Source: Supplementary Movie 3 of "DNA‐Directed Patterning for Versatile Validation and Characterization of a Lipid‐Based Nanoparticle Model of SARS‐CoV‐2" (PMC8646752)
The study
The authors make S-liposomes, lipid nanoparticles carrying the SARS-CoV-2 spike (S) protein on their surface, as a safe model of the virus. They test them on DNA-patterned glass slides and with cultured cells that express ACE2, the receptor for spike.

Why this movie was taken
It is part of the live-cell test of the S-liposomes. Human 293T cells transduced to express ACE2 were seeded on poly-L-lysine-coated plates, cultured overnight, then given S-liposomes. The liposomes contain the lipid dye DiO, shown here in greyscale; no separate cell label is described, so the signal reports the liposome dye. Single panel, 40x objective, ImageXpress Micro imaging system. Images were taken every 30 min for 4 h (9 frames). No scale bar or clock is visible in the frames. Plain and CD63-bearing liposomes were the comparisons in the study but are not described as part of this movie.

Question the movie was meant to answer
How do the amount and distribution of liposome fluorescence, relative to the cells, behave over the hours after S-liposomes are added?

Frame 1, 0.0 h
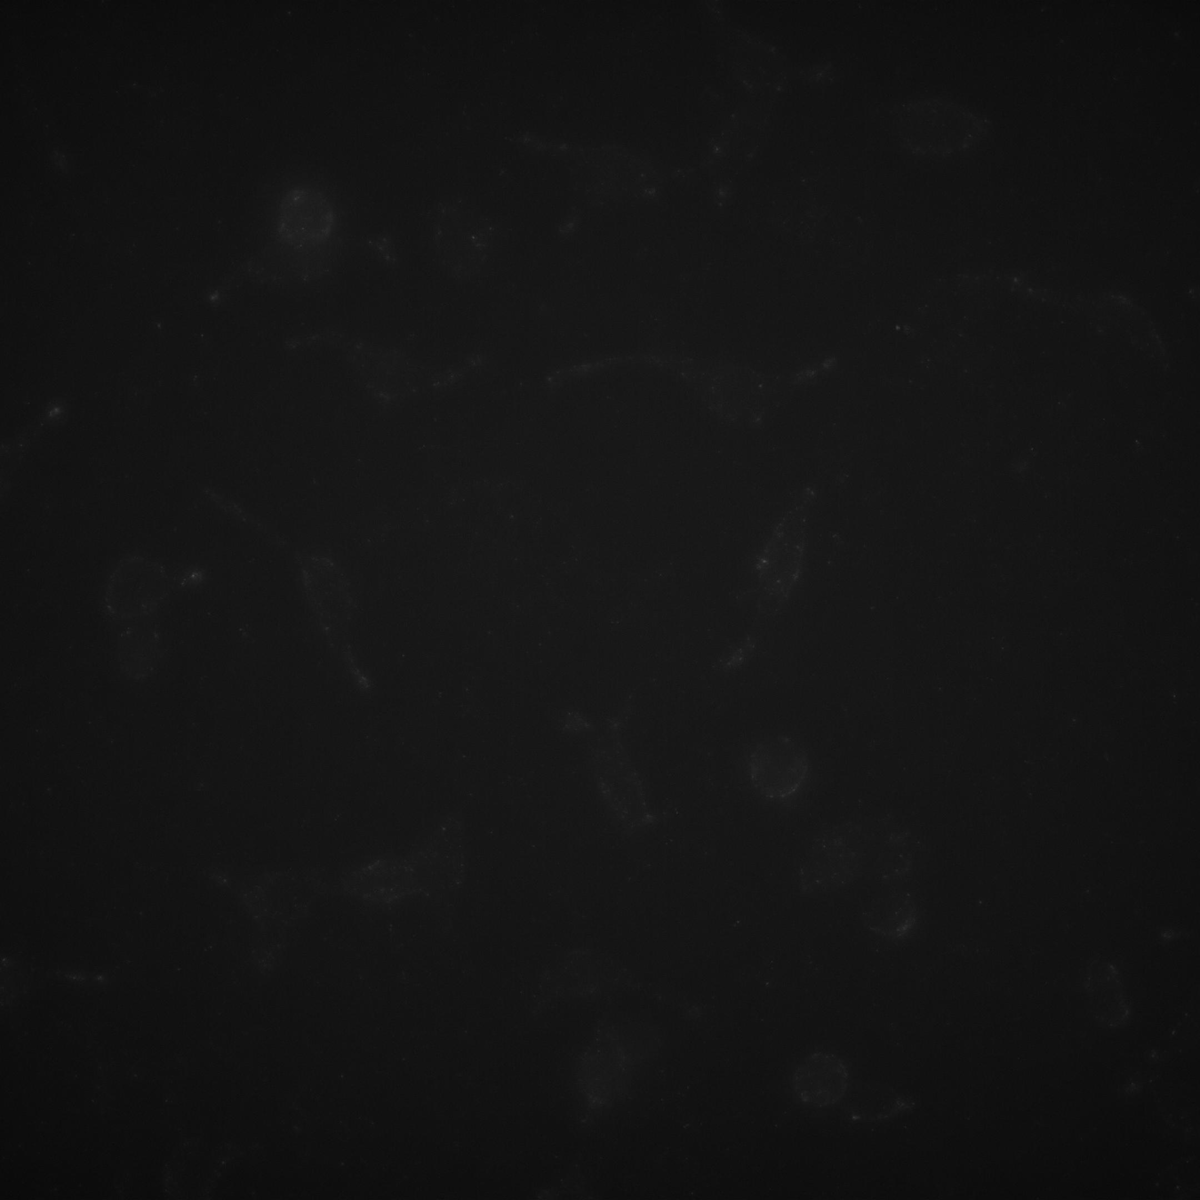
The system is a sparse culture of human 293T cells carrying ACE2, the receptor that SARS-CoV-2 spike binds, now meeting liposomes that display spike and hold the lipid dye DiO. In virus infection, spike docks on ACE2 and the particle then enters by endocytosis or by fusing with the membrane. A spike liposome could follow the same early steps, so the experiment asks how much dye the cells gather over 4 h and where it goes. DiO reports lipid, not spike or ACE2, so nonspecific sticking or dye transfer between membranes could also label cells.

At this first time point the cells have gathered only a little dye, and the signal is very weak before brightening. Cells can already be made out, so some liposomes have probably bound before or during the first exposure, although autofluorescence may add to this. Rounded cells carry the dye as a rim, as expected for particles on the plasma membrane, while spread cells carry it as puncta over their bodies and thin processes, often densest at the tips. Puncta between cells are probably liposomes or aggregates stuck to the poly-L-lysine, and the haze suggests unbound liposomes in the medium. Surface and internalised puncta cannot be separated here.

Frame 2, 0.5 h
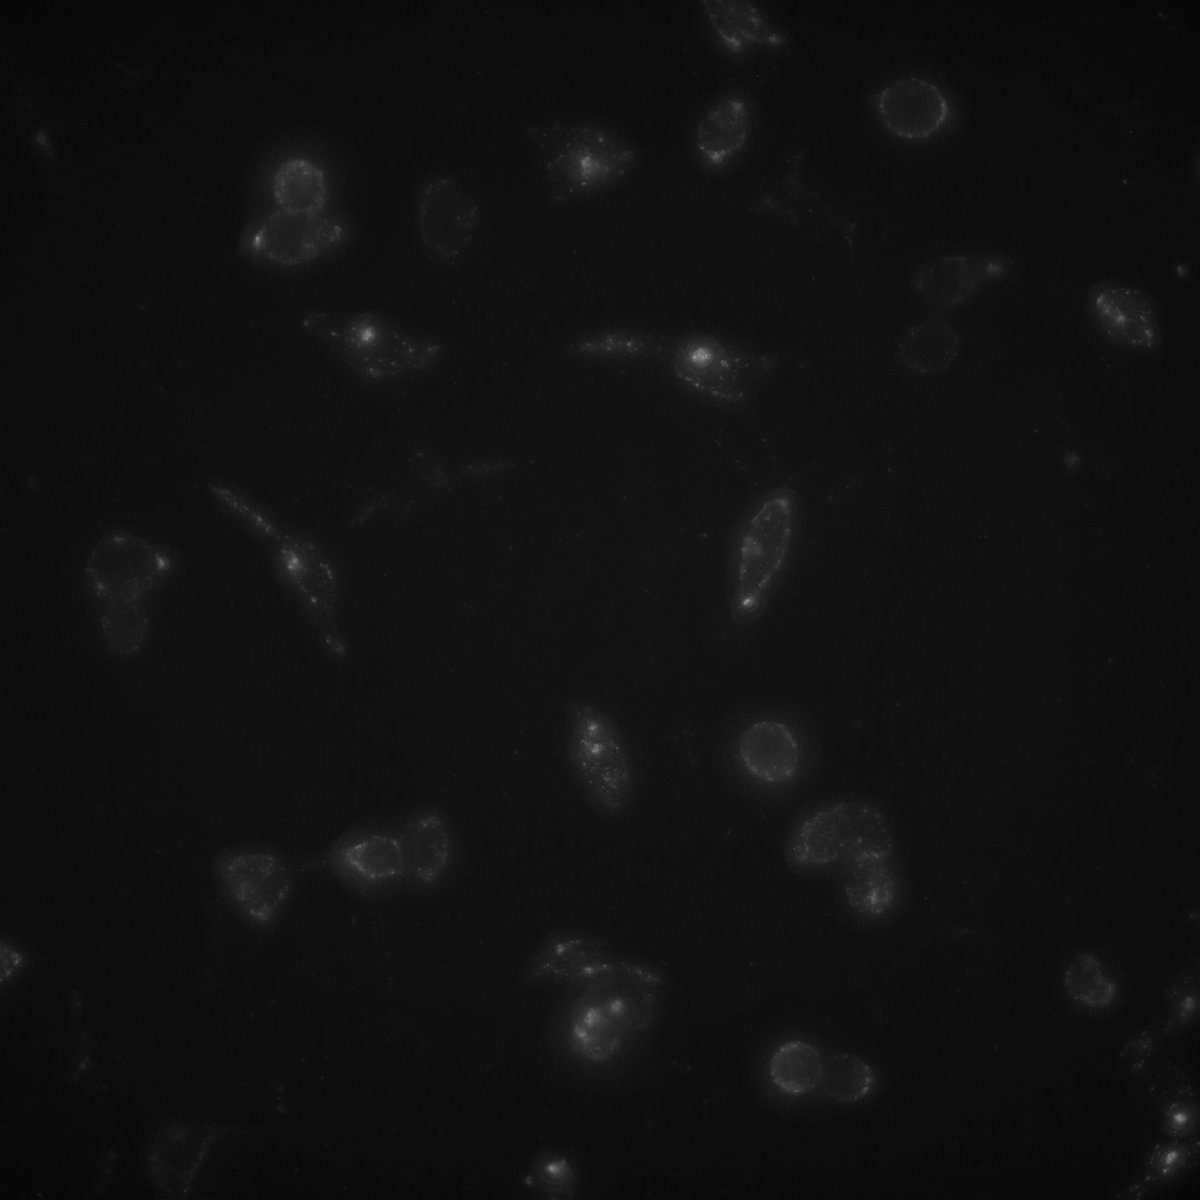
In this half hour the cells gather dye quickly, about fourfold, and begin to concentrate it, so liposome lipid is arriving faster than it is lost. Cell bodies that needed brightening before now stand out unaided, while the haze between them has fallen. That fits free liposomes leaving the medium as they bind. The bare substrate gains dots too, so the polylysine also collects liposomes, by settling or sticking without ACE2. The field moved and focus may have changed since the first image, so the exact rise is uncertain.

The dye's distribution now differs between cells. Several spread cells hold one or a few large bright clusters in the cell body, probably endosomes carried along microtubules toward the cell centre, a journey that typically takes tens of minutes. Clustering on the upper surface could look similar. Many rounded cells still keep a punctate rim, suggesting that uptake lags there, perhaps because ACE2 levels vary.

Many cells have also shortened their processes and rounded up. Handling or cooling stress could cause this, and the movie cannot tie it to the liposomes.

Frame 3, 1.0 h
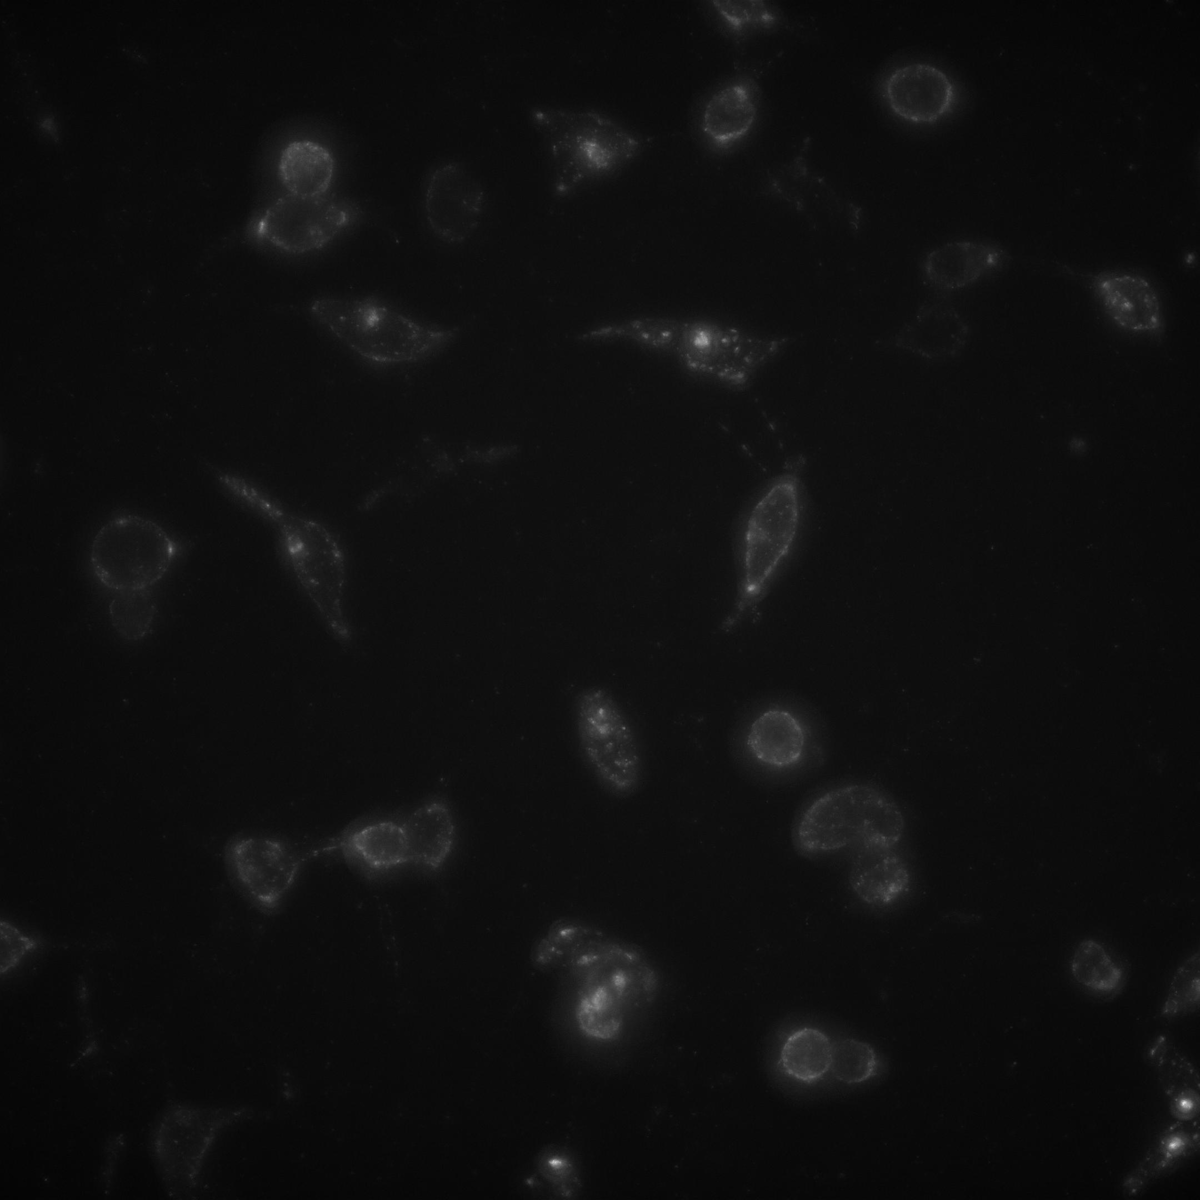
Cells keep gathering liposome lipid, adding almost half again to what they held at 0.5 h, and it now marks their membranes more evenly. The gain is smaller than in the first half hour but still large, so supply has not run out. Several rims, such as that of the large round cell with a small partner, have changed from separate dots to a nearly continuous outline. Denser binding of small particles could do this, as could DiO spreading into the plasma membrane by lipid exchange or fusion; a focal change could also sharpen outlines.

The large clusters persist in the same spread cells, alongside many smaller puncta. This fits a lasting central endosomal pool still being fed from the periphery, although lasting surface aggregates are not excluded.

Several spread cells again show tapered ends, and dotted thin strands extend from one elongated cell and link two neighbours. The earlier shortening was therefore at least partly reversible, or partly processes lying out of focus, which argues against progressive liposome toxicity in these cells.

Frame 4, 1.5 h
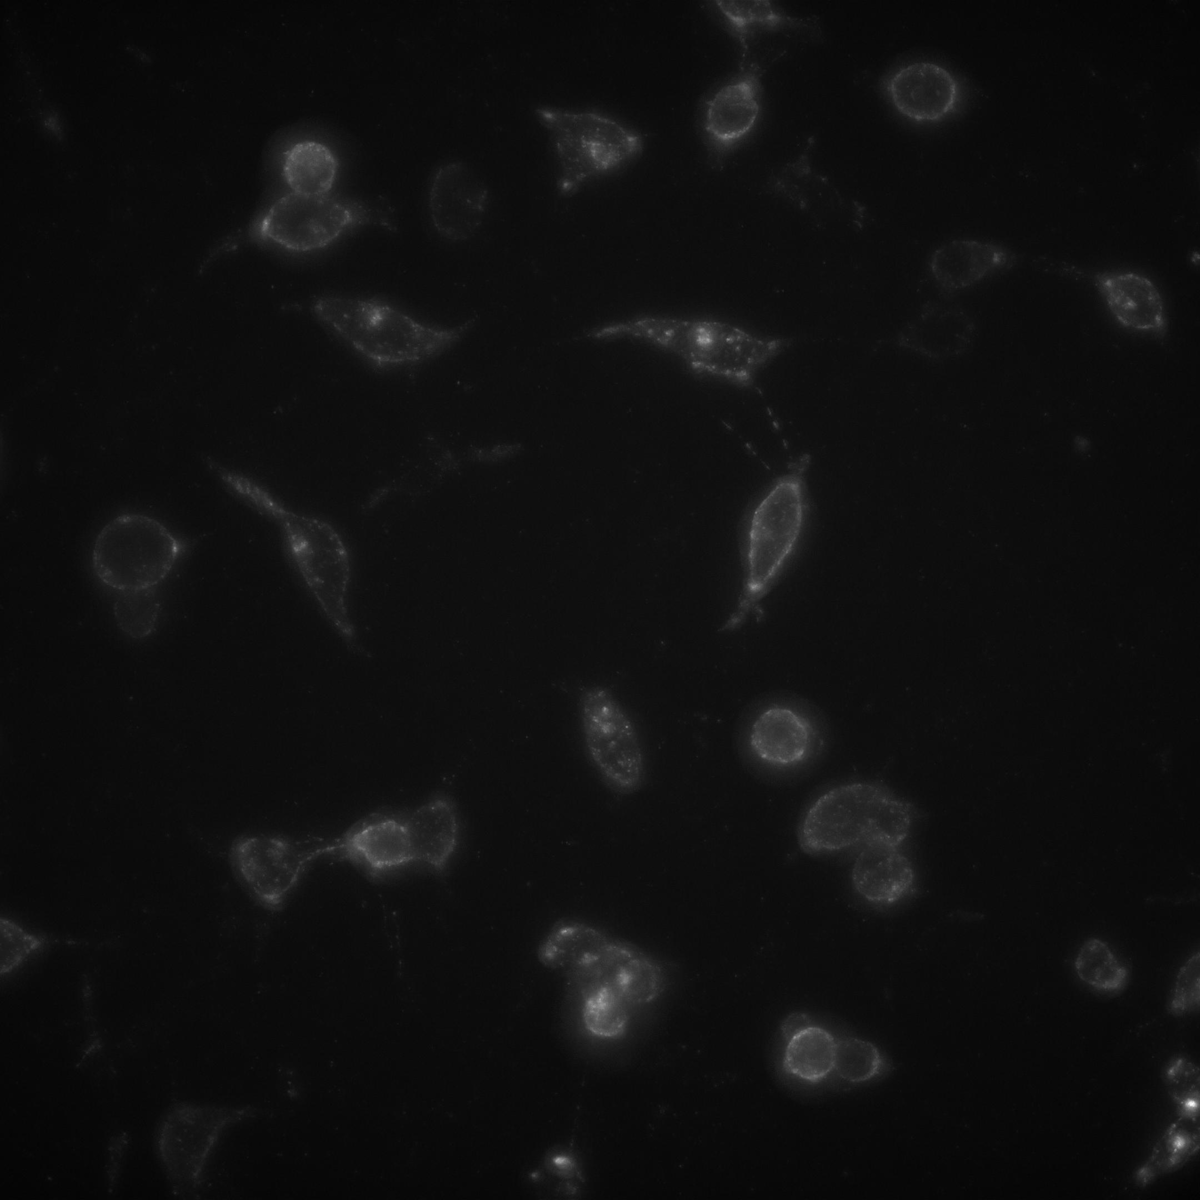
The cells are still loading liposome lipid, gaining about a quarter more in this half hour, and much of what is added lies along membranes. The haze between cells has nearly stopped falling, so the medium seen here no longer visibly pays for the gain; liposomes settling from above, or packed dye brightening as it dilutes into cell membranes, could.

The triangular cell shows the redistribution best: at 1.0 h it held a bright central cluster and scattered dots, whereas now its cluster is weaker and its edges and corners are continuously outlined. DiO moving into the plasma membrane, by lipid exchange, fusion or recycling from endosomes, could explain this, though a slightly lower focal plane could too. Other spread cells keep their central clusters, so any endosomal pool has not simply emptied.

Thin processes also carry dye more visibly, including the strand linking two neighbours and one extending from the lower cell of a stacked pair. The cells remain active: one rounded cell has a new small bulge, probably a bleb or protrusion.

Faint cells remain faint beside bright neighbours, so uptake differences persist, perhaps reflecting ACE2 level.

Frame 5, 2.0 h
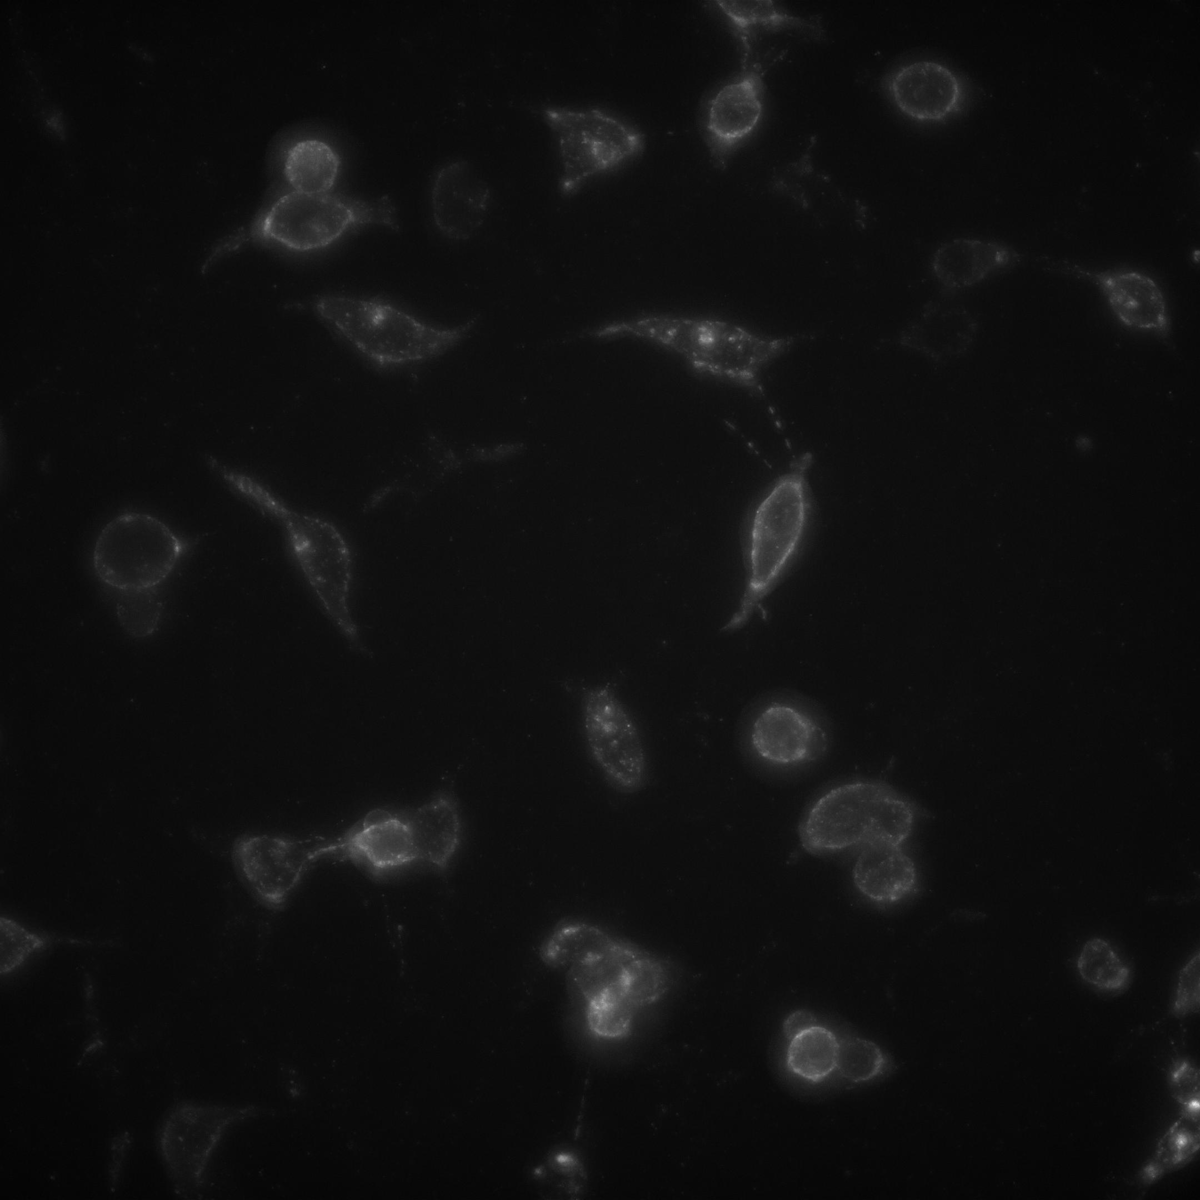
Uptake is slowing, and the cells now differ in how far along they are. Overall they gain about a tenth more liposome lipid in this half hour, but several spread cells, such as the triangular one, have almost stopped brightening, while the elongated cell and the bright cell of the three-cell row still gain about a fifth. Rims of the isolated round cell, the curved cell and the elongated cell are more continuous. Continued lipid exchange or fusion could explain this, though slight defocus could also blur puncta. Central clusters persist in the spread cells, slightly dimmer.

The beads on the thin strands between two cells sit where they were 30 min ago, so they are probably particles or swellings held on stable tethers or retraction fibres. On a strand trailing from the three-cell row, however, one bright bead has moved outward by about a quarter of a cell width, past still neighbours. That strand may have detached from the cell and be shortening toward its anchored end.

Two more rounded cells now show small, dim side bulges, and the one noted at 1.5 h is still there. Ordinary blebs cycle in about a minute (PMC4632591), so that one is either a longer-lived protrusion or repeated blebbing.

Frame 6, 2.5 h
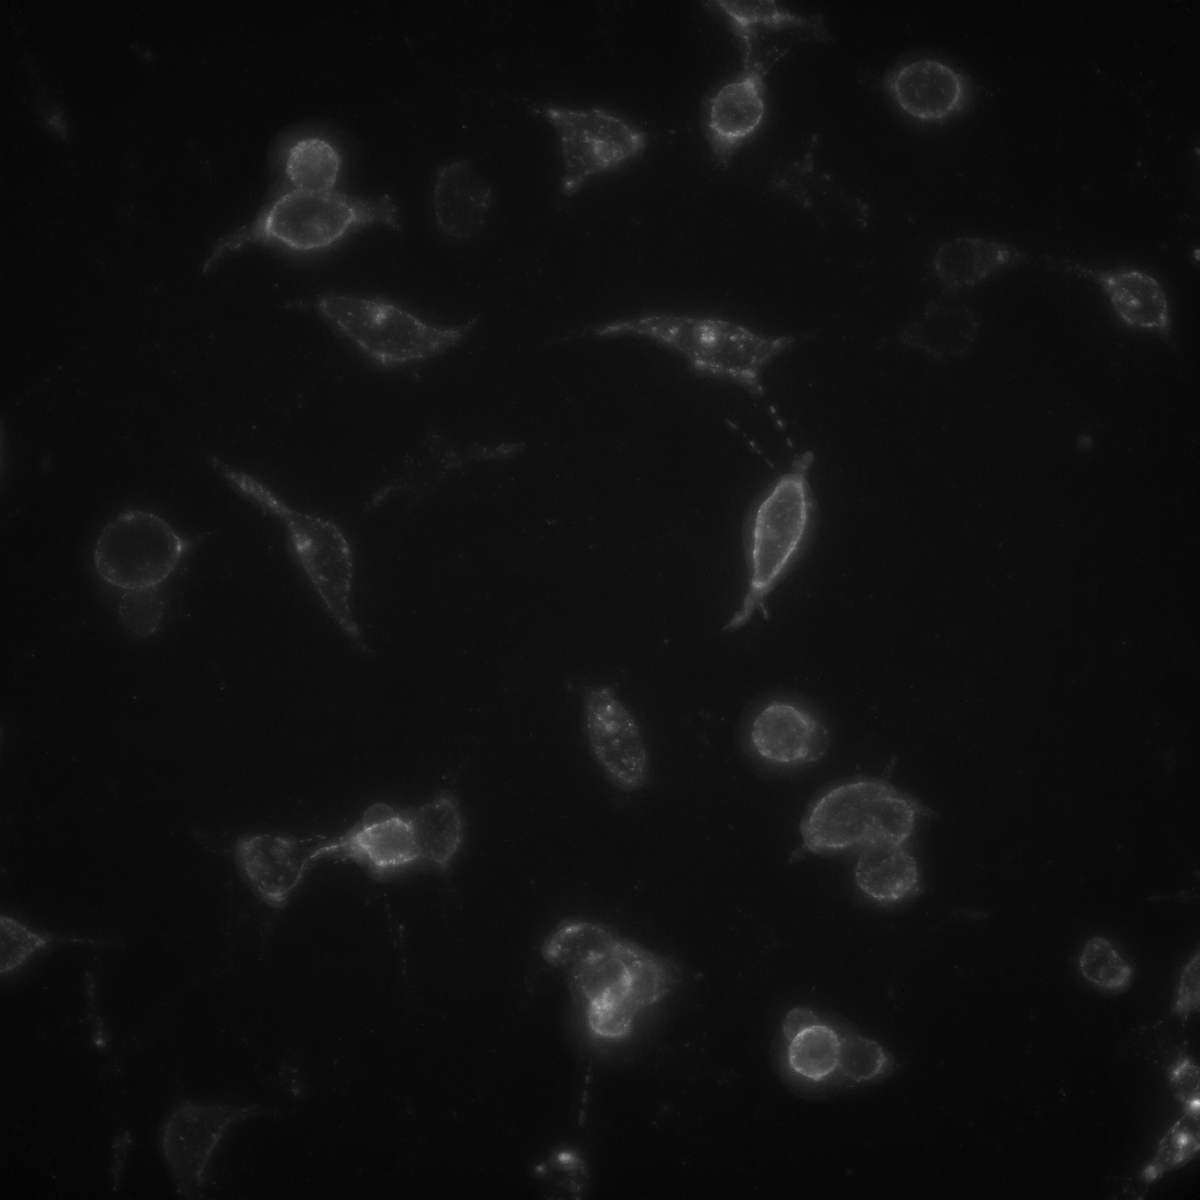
The system reaches its plateau: over this half hour the cells together gain only about a twentieth more liposome lipid. The level total hides two groups. Spread cells such as the long, oval and triangular ones have stopped gaining, whereas the elongated cell and the bright cell of the three-cell row still brighten by more than a tenth. Local supply therefore cannot be fully exhausted; the stalled cells may be saturated, or balancing uptake against loss and bleaching.

In the tight clump, the dye now draws clearer curved borders where cells meet, and the elongated cell's rim is smoother. Lipid exchange or fusion could do this, though a slight focal change would also sharpen borders. The oval cell still keeps its large clusters and many small puncta, so smoothing is not uniform and a vesicular or surface-particle pool remains.

The curved cell shows a small pointed protrusion more clearly at its lower edge, a modest sign of continued membrane activity. The side bulges persist, and the one in the three-cell row has widened slightly beneath a smooth, thin labelled outline. This slow growth makes ordinary short-lived blebs or a dim neighbouring cell less likely than a lasting membrane swelling.

